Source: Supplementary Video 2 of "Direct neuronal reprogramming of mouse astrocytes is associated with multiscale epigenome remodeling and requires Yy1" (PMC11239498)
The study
The authors put the transcription factor Neurogenin2 (Ngn2), or PmutNgn2, a mutant form resistant to phosphorylation, into cultured astrocytes from the cerebral cortex of 5–6-day-old mice, and compare how the two affect cell fate, gene expression and chromatin.

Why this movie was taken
It is the PmutNgn2 half of a live-imaging comparison; a companion movie shows Ngn2. Cells carry a doxycycline-inducible lentivirus encoding PmutNgn2 and GFP from one transcript, so GFP marks transduced cells; it is not a marker of cell type. Single grey panel, apparently the GFP fluorescence channel (phase contrast was also recorded), widefield, ×10 objective. GFP images were taken every 4 h; the printed clock runs from 0 to 160 h over 41 frames. How time zero relates to doxycycline addition is not stated. Scale bar 50 µm. The authors scored a cell as neuron-like in shape if it had one or two processes, with a process at least three times the soma length.

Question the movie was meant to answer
Do GFP-positive cells expressing PmutNgn2 change shape over time, and if so, when and how?

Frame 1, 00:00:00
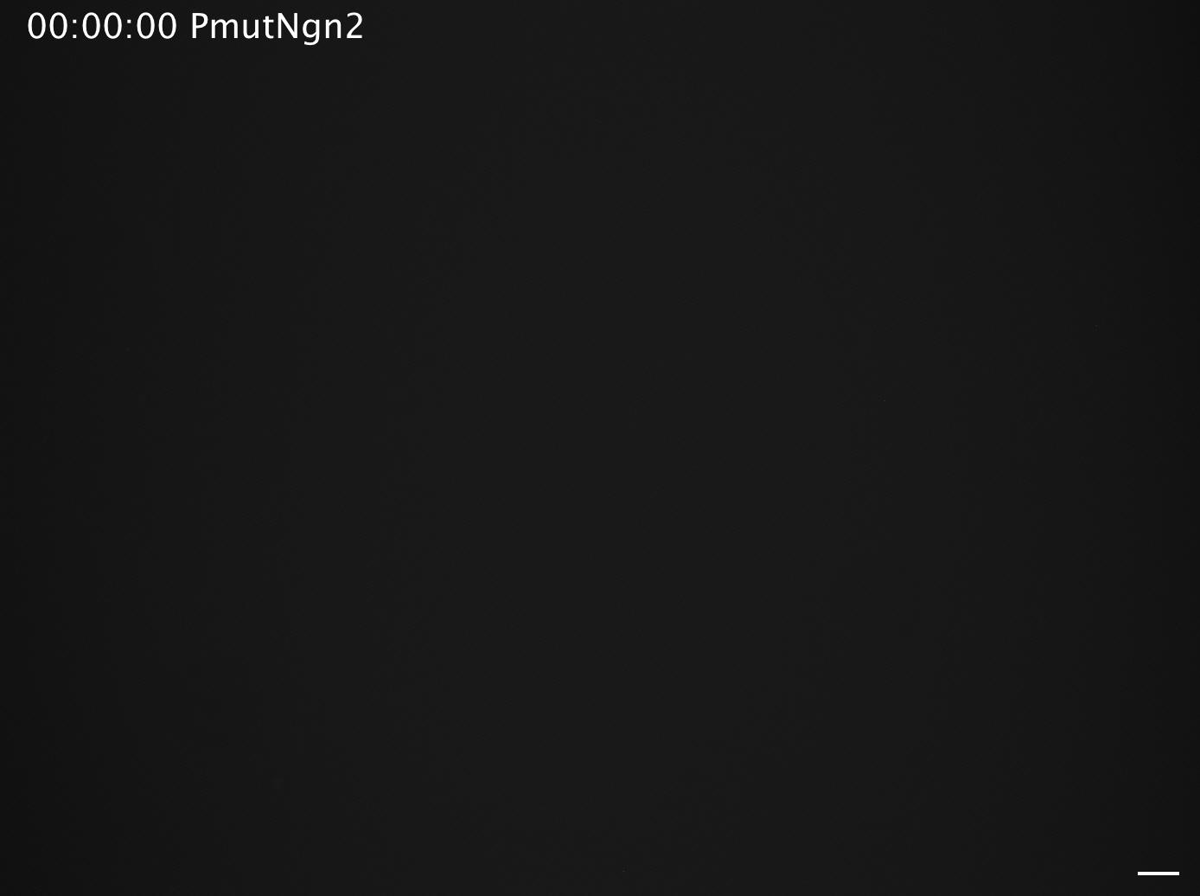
The dish holds astrocytes from early postnatal mouse cortex, glia that in culture normally spread into flat, broad cells and keep their neuronal genes largely silent. The lentivirus adds a doxycycline-controlled gene for PmutNgn2. Ngn2 is a proneural bHLH factor that, in the developing cortex, pairs with E-proteins, binds E-box DNA and starts a neurogenic cascade. Work in other systems shows that proline-directed kinases such as Cdks phosphorylate Ngn2 and restrain it, so the mutant should escape that brake. The experiment asks whether this is enough to make a glial cell rebuild its cytoskeleton, drawing in its broad body and sending out one or two long, thin processes.

At this point the transduced cells have not made enough GFP to be seen. Even strongly brightened, the field shows only uneven background and a few faint specks, none with a recognisable soma or process. Because GFP and PmutNgn2 share a transcript, the cassette is probably still off or only just induced, with GFP yet to be translated, mature and accumulate; PmutNgn2 itself could be present below this detection limit. The dark field does not mean an empty dish: astrocytes without GFP are invisible in this channel, so their starting shape cannot be judged here.

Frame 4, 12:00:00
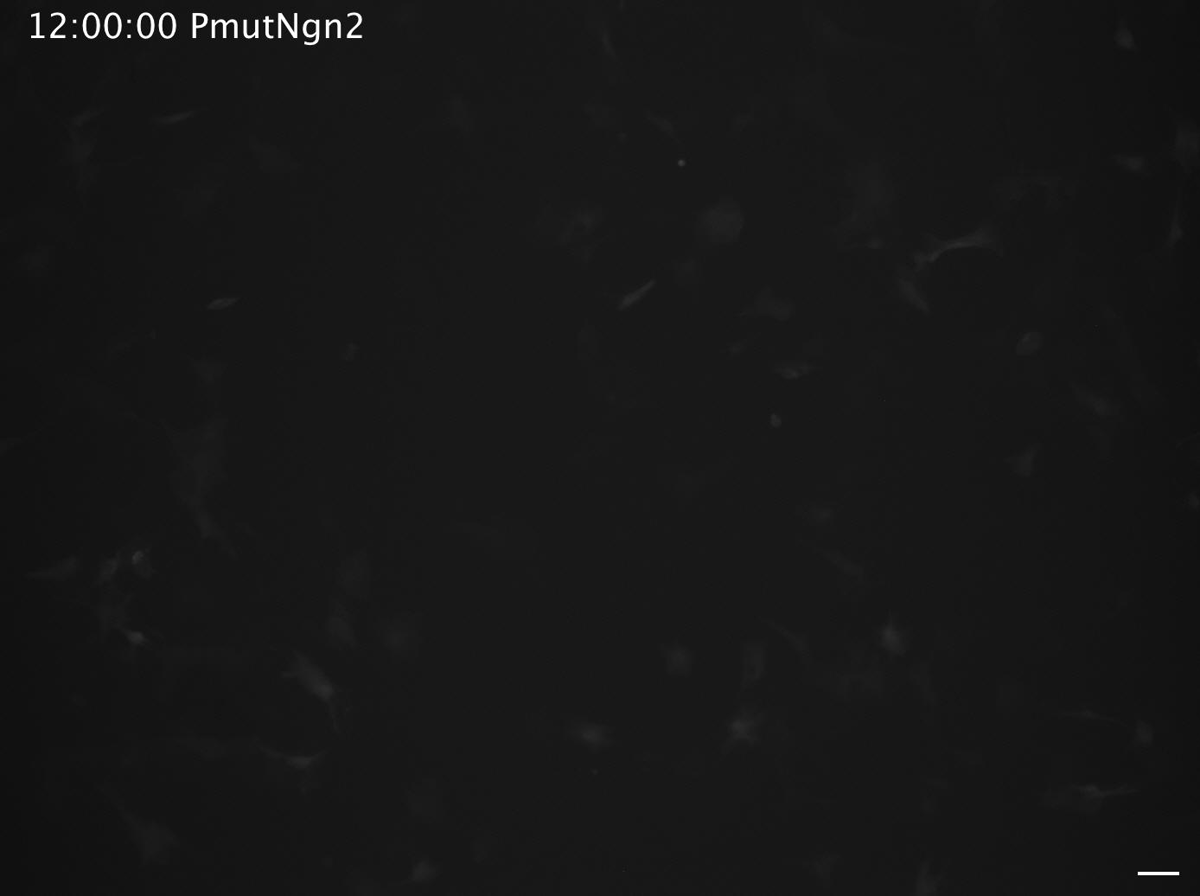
The transduced astrocytes have switched on the cassette. GFP is barely above background at 4 h, outlines scattered cells by 8 h and fills dozens by 12 h. That lag fits induction near time zero, followed by transcription, translation and GFP maturation, so PmutNgn2 is probably accumulating too, since both come from one transcript. Cells differ widely in GFP, probably because lentiviral copy number and integration site vary, although in widefield a thin, spread cell also looks dimmer than a compact one.

GFP now shows the cells' near-starting shapes. Many are broad, polygonal or ragged-edged, as expected of cultured astrocytes; others are spindle-shaped or stellate, and a few have tapering extensions. Some spindles may be elongated glia rather than early converts, because elongated cells are already present when GFP first reveals them. No clear population with a small soma and long, thin processes has appeared. Any PmutNgn2-driven transcriptional change has probably not yet reached the cytoskeleton.

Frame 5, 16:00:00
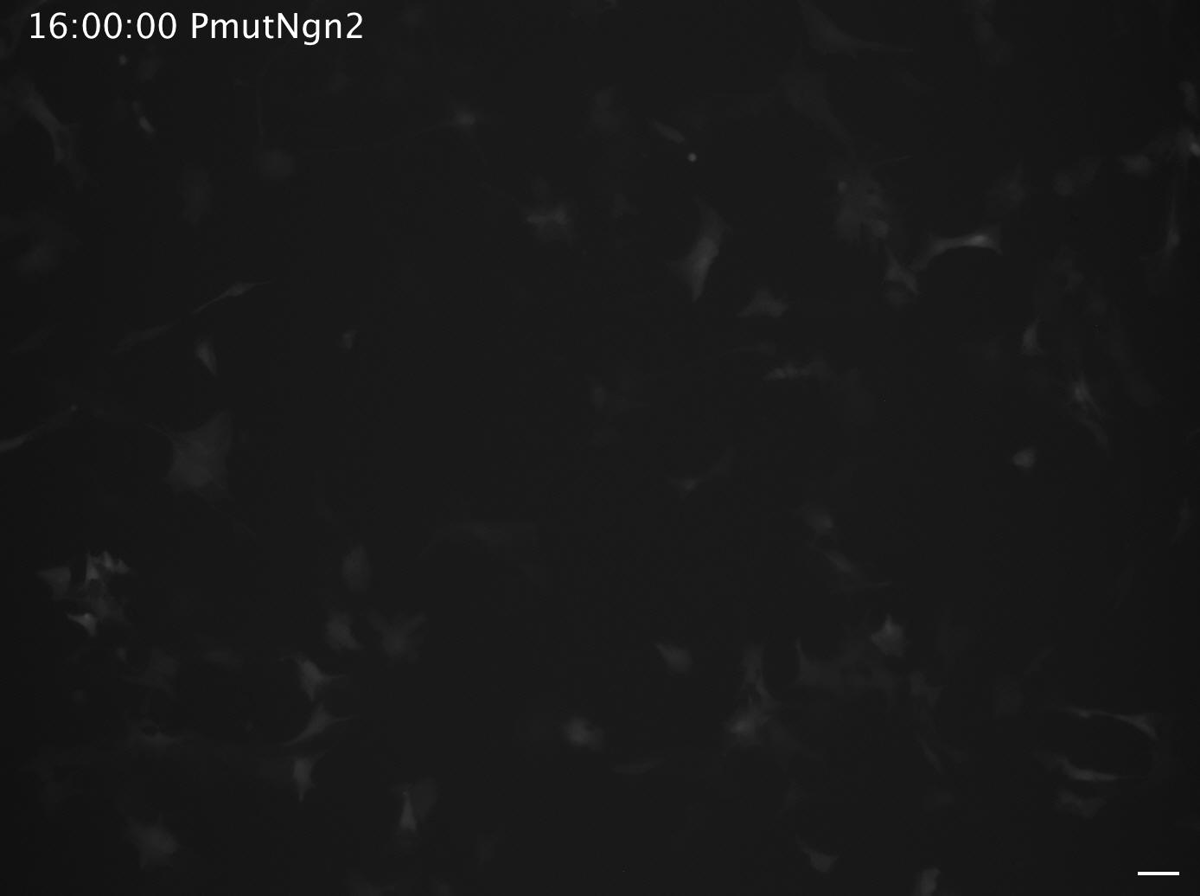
The transduced astrocytes keep accumulating GFP and are remodelling as glia do, but they have not taken on a neuronal shape. Many cells faint at 12 h are now clearer, so the shared transcript is still being expressed and PmutNgn2 is probably rising with it.

Some cell outlines changed within these 4 h. In the lower left, a broad astrocyte has lost its tapering lower arm and is now more polygonal. Above centre, a cell that was rounded and flat appears to have narrowed into a wedge, if it is the same cell. Such changes fit actin-driven protrusion and retraction in motile cultured glia, though an early PmutNgn2 effect cannot be excluded. Near the lower left, two cells lie where one elongated cell was prominent; division is possible, but a neighbour could have moved in or become bright enough to see.

The longer extensions mostly taper from wide bodies. Because changes go both ways, there is no common shift yet toward small somata with long processes.

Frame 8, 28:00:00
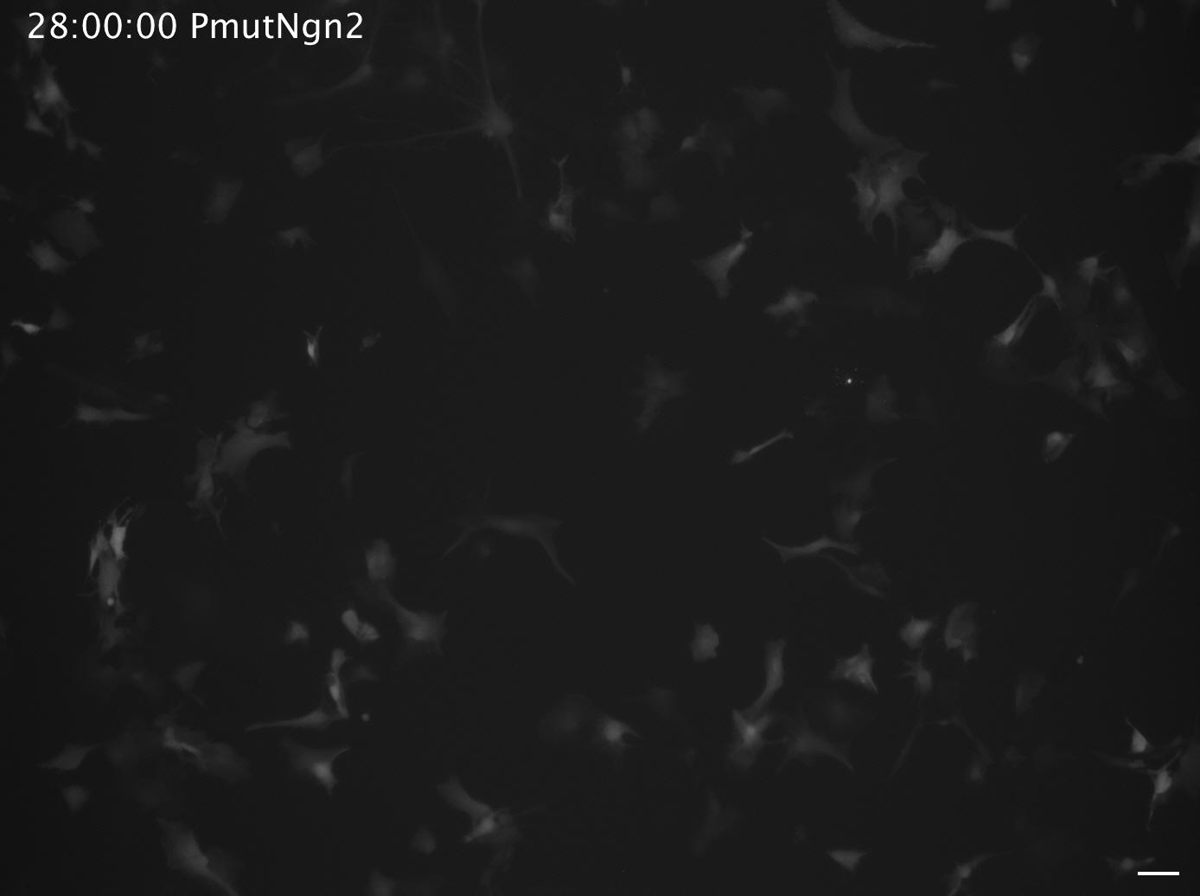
The transduced astrocytes are still building up the shared transcript's products: GFP rises steadily in already visible cells and brings more into view, so PmutNgn2 is probably rising too. Cell bodies are now being reshaped more actively, but most remain glial, broad or spindle-shaped. A cell also breaks up: in the upper field right of centre, a small stellate cell at 24 h is replaced at 28 h by fine specks around one bright particle, as in apoptosis.

In the far-left cluster, ragged cells draw together by 20 h, then align as narrow bodies with short, pointed tips. A cell to their lower right extends a tapering arm between 20 and 28 h, while one above centre shrinks from a ragged patch to a compact soma with a short process. Actomyosin retraction coupled to local protrusion could produce these changes; they may be early conversion or ordinary glial motility. Close to the shrinking cell, nearer the top, a rounded cell at 24 h has become two touching bodies, suggesting division.

Near the top, one cell shows several long, thin processes. It was faintly visible at 16 h, so rising GFP may be revealing existing branches, and having more than two falls outside the authors' neuron-like criterion.

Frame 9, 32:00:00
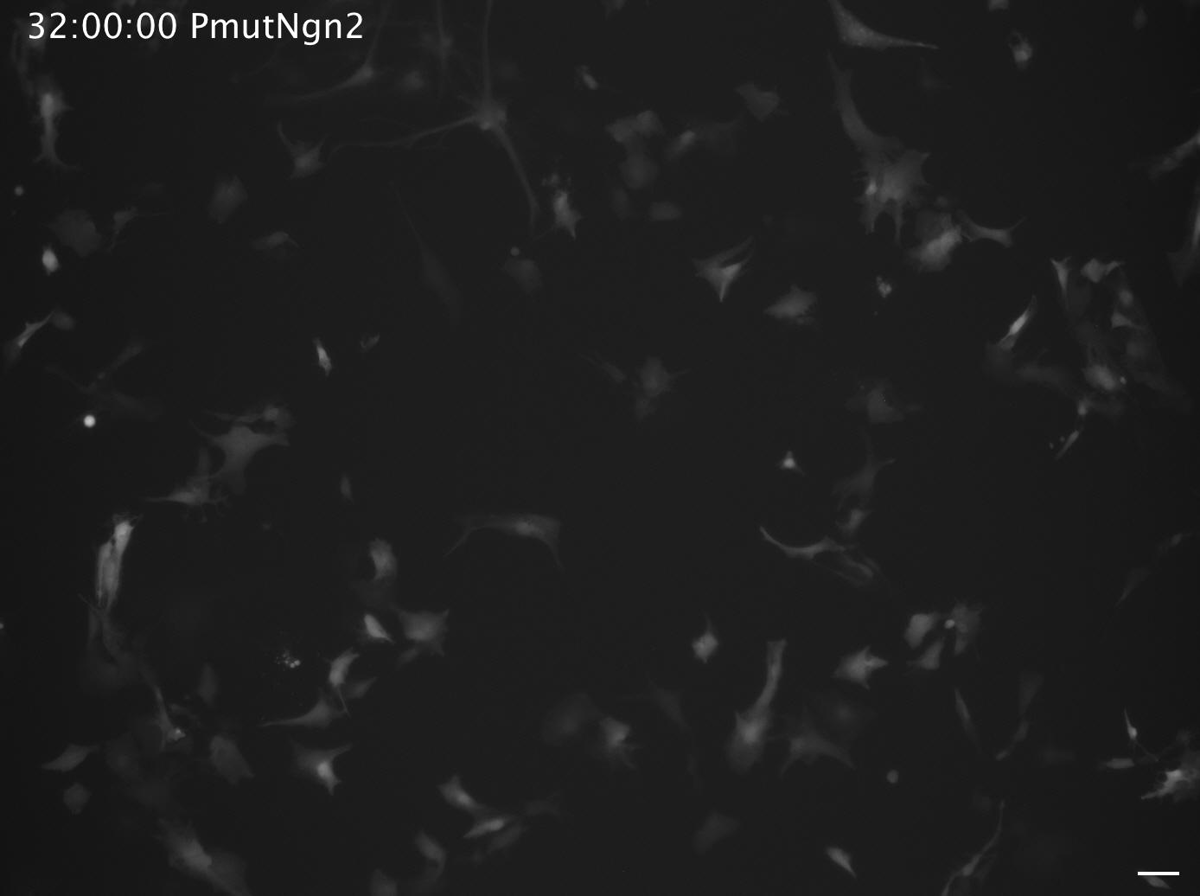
More transduced cells are now dying while others keep reshaping. In the lower left, a small compact cell present at 28 h is gone, and a cluster of bright fragments lies close to where it was, as expected if it broke up by apoptosis. Farther left, a bright sphere appears beside the former position of an elongated cell; it could be rounding for mitosis or dying. In other work, live imaging shows that many cells die during neuronal reprogramming, and limiting oxidative stress or ferroptosis raises conversion (PMC11394536), but viral or culture stress could also explain isolated losses here.

Among the survivors, the far-left cells have packed into a smoother, narrow bundle, and a ragged neighbour has drawn its body downward and put out a pointed arm and fine branches. The multiprocessed cell near the top now shows a longer lower process, through growth or better GFP filling. Most cells remain broad, wedge-shaped or spindle-shaped, so remodelling is still mixed, without a common turn to neuronal form.

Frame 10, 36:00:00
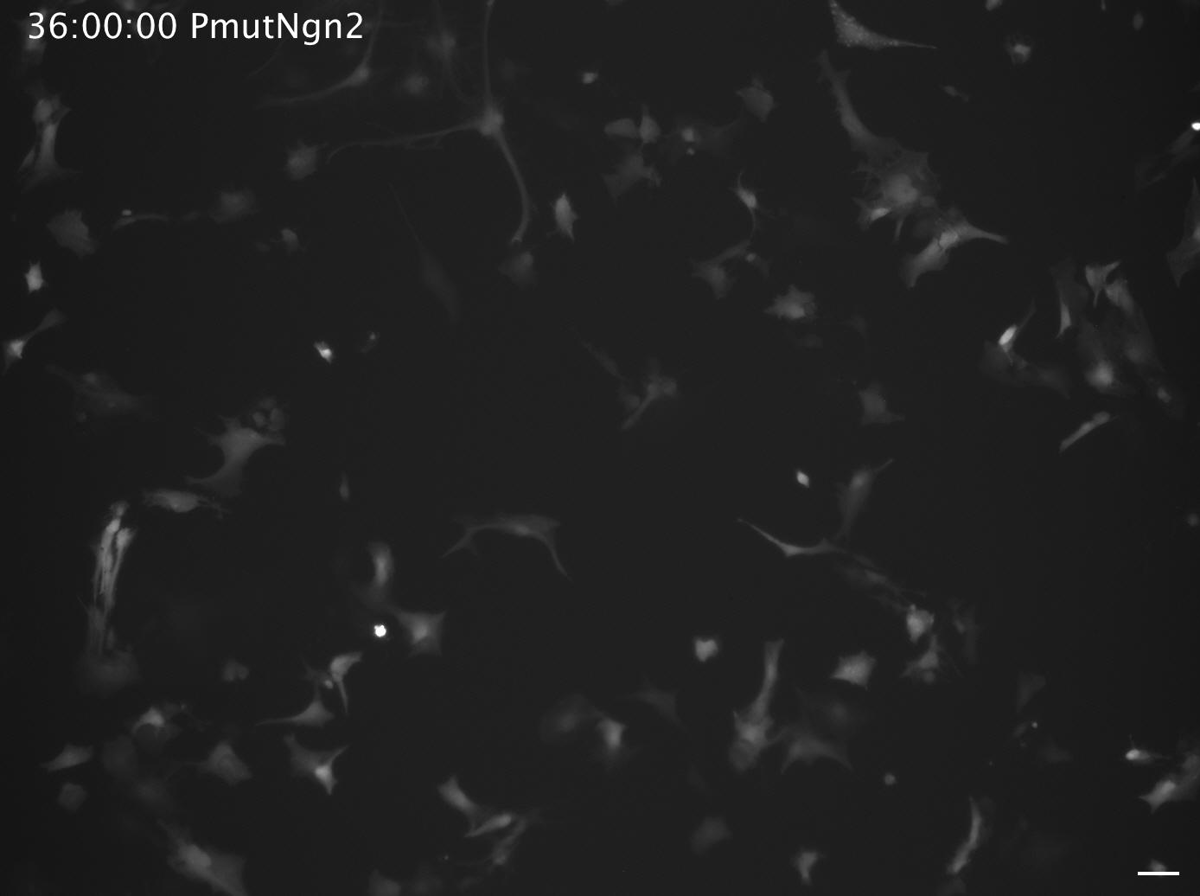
The transduced cells are turning over and some are narrowing, but the population still has not become neuronal. In the lower left, a wedge-shaped cell has been replaced by a small, very bright sphere. Rounding concentrates its GFP and could precede either division or death. The earlier far-left sphere has vanished with no clear daughter pair, so detachment after death now looks likelier than mitosis, and the fragment cluster is gone too, probably dispersed.

Right of centre, the bowed cell lengthens and straightens its tapering arm while its ragged neighbour becomes a spindle. Farther right, a bright cell compacts its soma but keeps a thin process, and a small triangular cell draws in its points. Retraction of actin-rich edges with growth of one polarised arm would explain this; it fits early conversion but also glial migration. A small cell with thin extensions appears near the upper centre, probably having crawled off a neighbour that has dimmed. Most others remain broad, so these are individual candidates.

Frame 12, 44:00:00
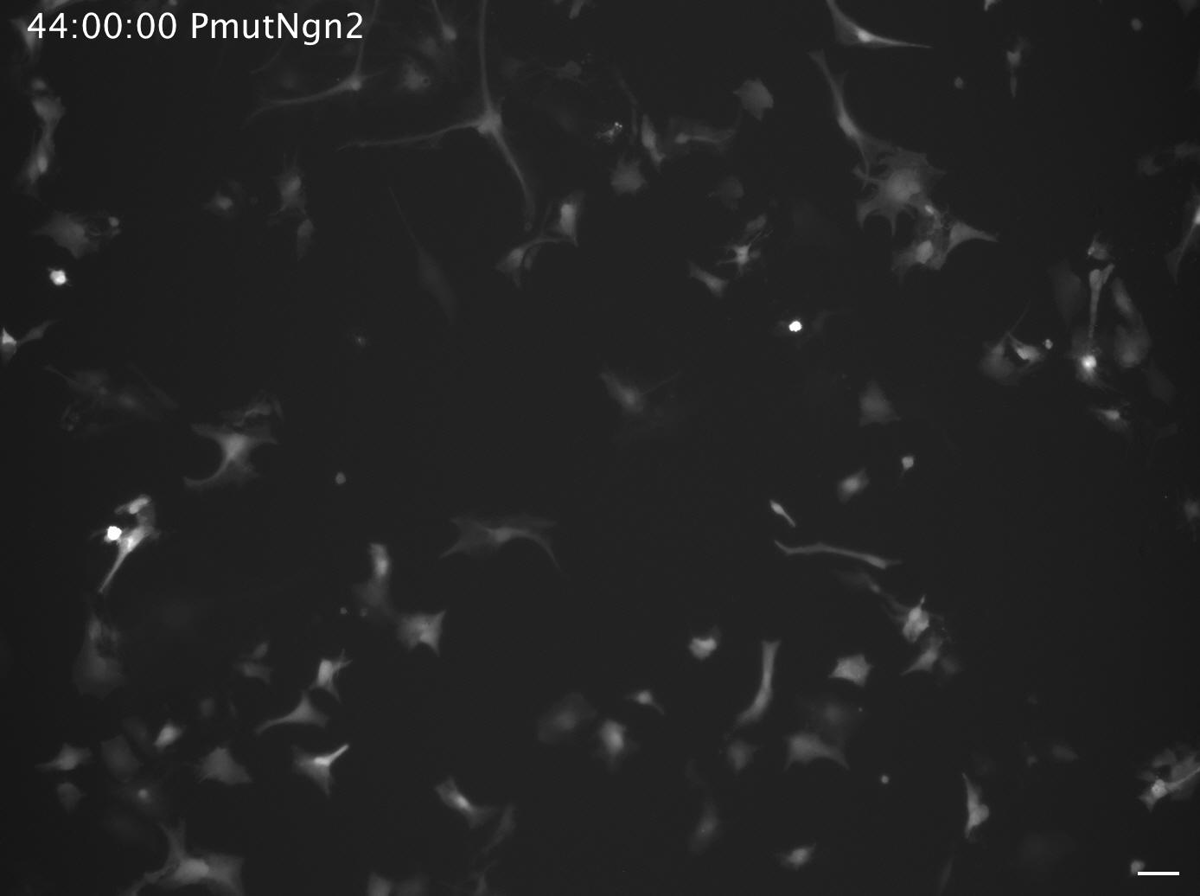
The transduced astrocytes are now contracting and dying in greater numbers, while a few survivors become slender. The far-left bundle shortens and splits by 40 h; by 44 h it is a compact knot with one tapering arm and a very bright sphere. The lower-left sphere left ambiguous at 36 h is gone by 40 h without a daughter pair, favouring death and detachment. New spheres stand where a ragged cell right of centre and a far-left cell had been. The latter had put out a thin process at 40 h, so early outgrowth does not secure survival. In the upper left, a small soma with two fine opposite processes at 40 h is no longer in that form at 44 h, so this neuron-like shape was brief.

Right of centre, the bowed cell first shortens, then becomes a long, thin rod; nearby, one spindle gives way to two small bodies. Two cells already lay there at 32 h, so they may have overlapped and separated rather than divided. Toward the right edge, a small soma now extends a thin process several times its length, a plausible neuron-like candidate. Microtubule-supported outgrowth could produce this, but glial elongation remains possible. The multiprocessed cell barely changes, and many others stay broad.

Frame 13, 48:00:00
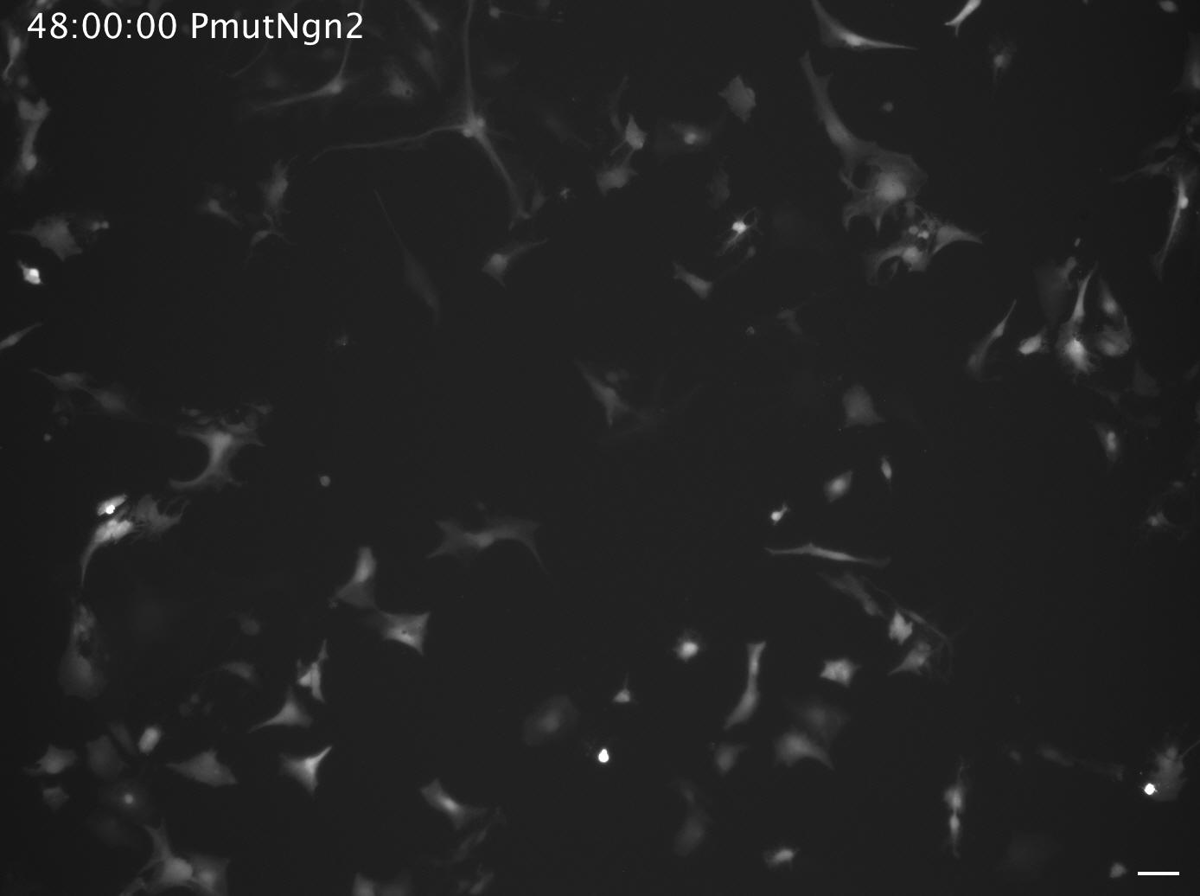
The transduced population is still losing some cells as others reshape, and slender form is proving reversible. The sphere right of centre is gone, leaving at most faint specks, which supports death and detachment. Near the lower centre a compact cell has given way to a new, very bright sphere, and another bright, rounded body has appeared at the lower right; whether these are dying or entering mitosis is undecided.

The slender candidate toward the right edge weakens: its thin process now looks like a thicker arm tapering from a broader soma, closer to a migrating glial cell than a stabilised neurite. Its triangular neighbour seems to have become a pointed spindle, while the long rod right of centre keeps its shape. At the lower right, one elongated cell now appears as two bodies in line, possibly a division.

The far-left knot loosens, and a dim, fringed cell spreads beside it, probably by renewed actin-driven protrusion. Most other cells remain broad or wedge-shaped, so there is still no sustained, shared neuronal programme visible in shape.

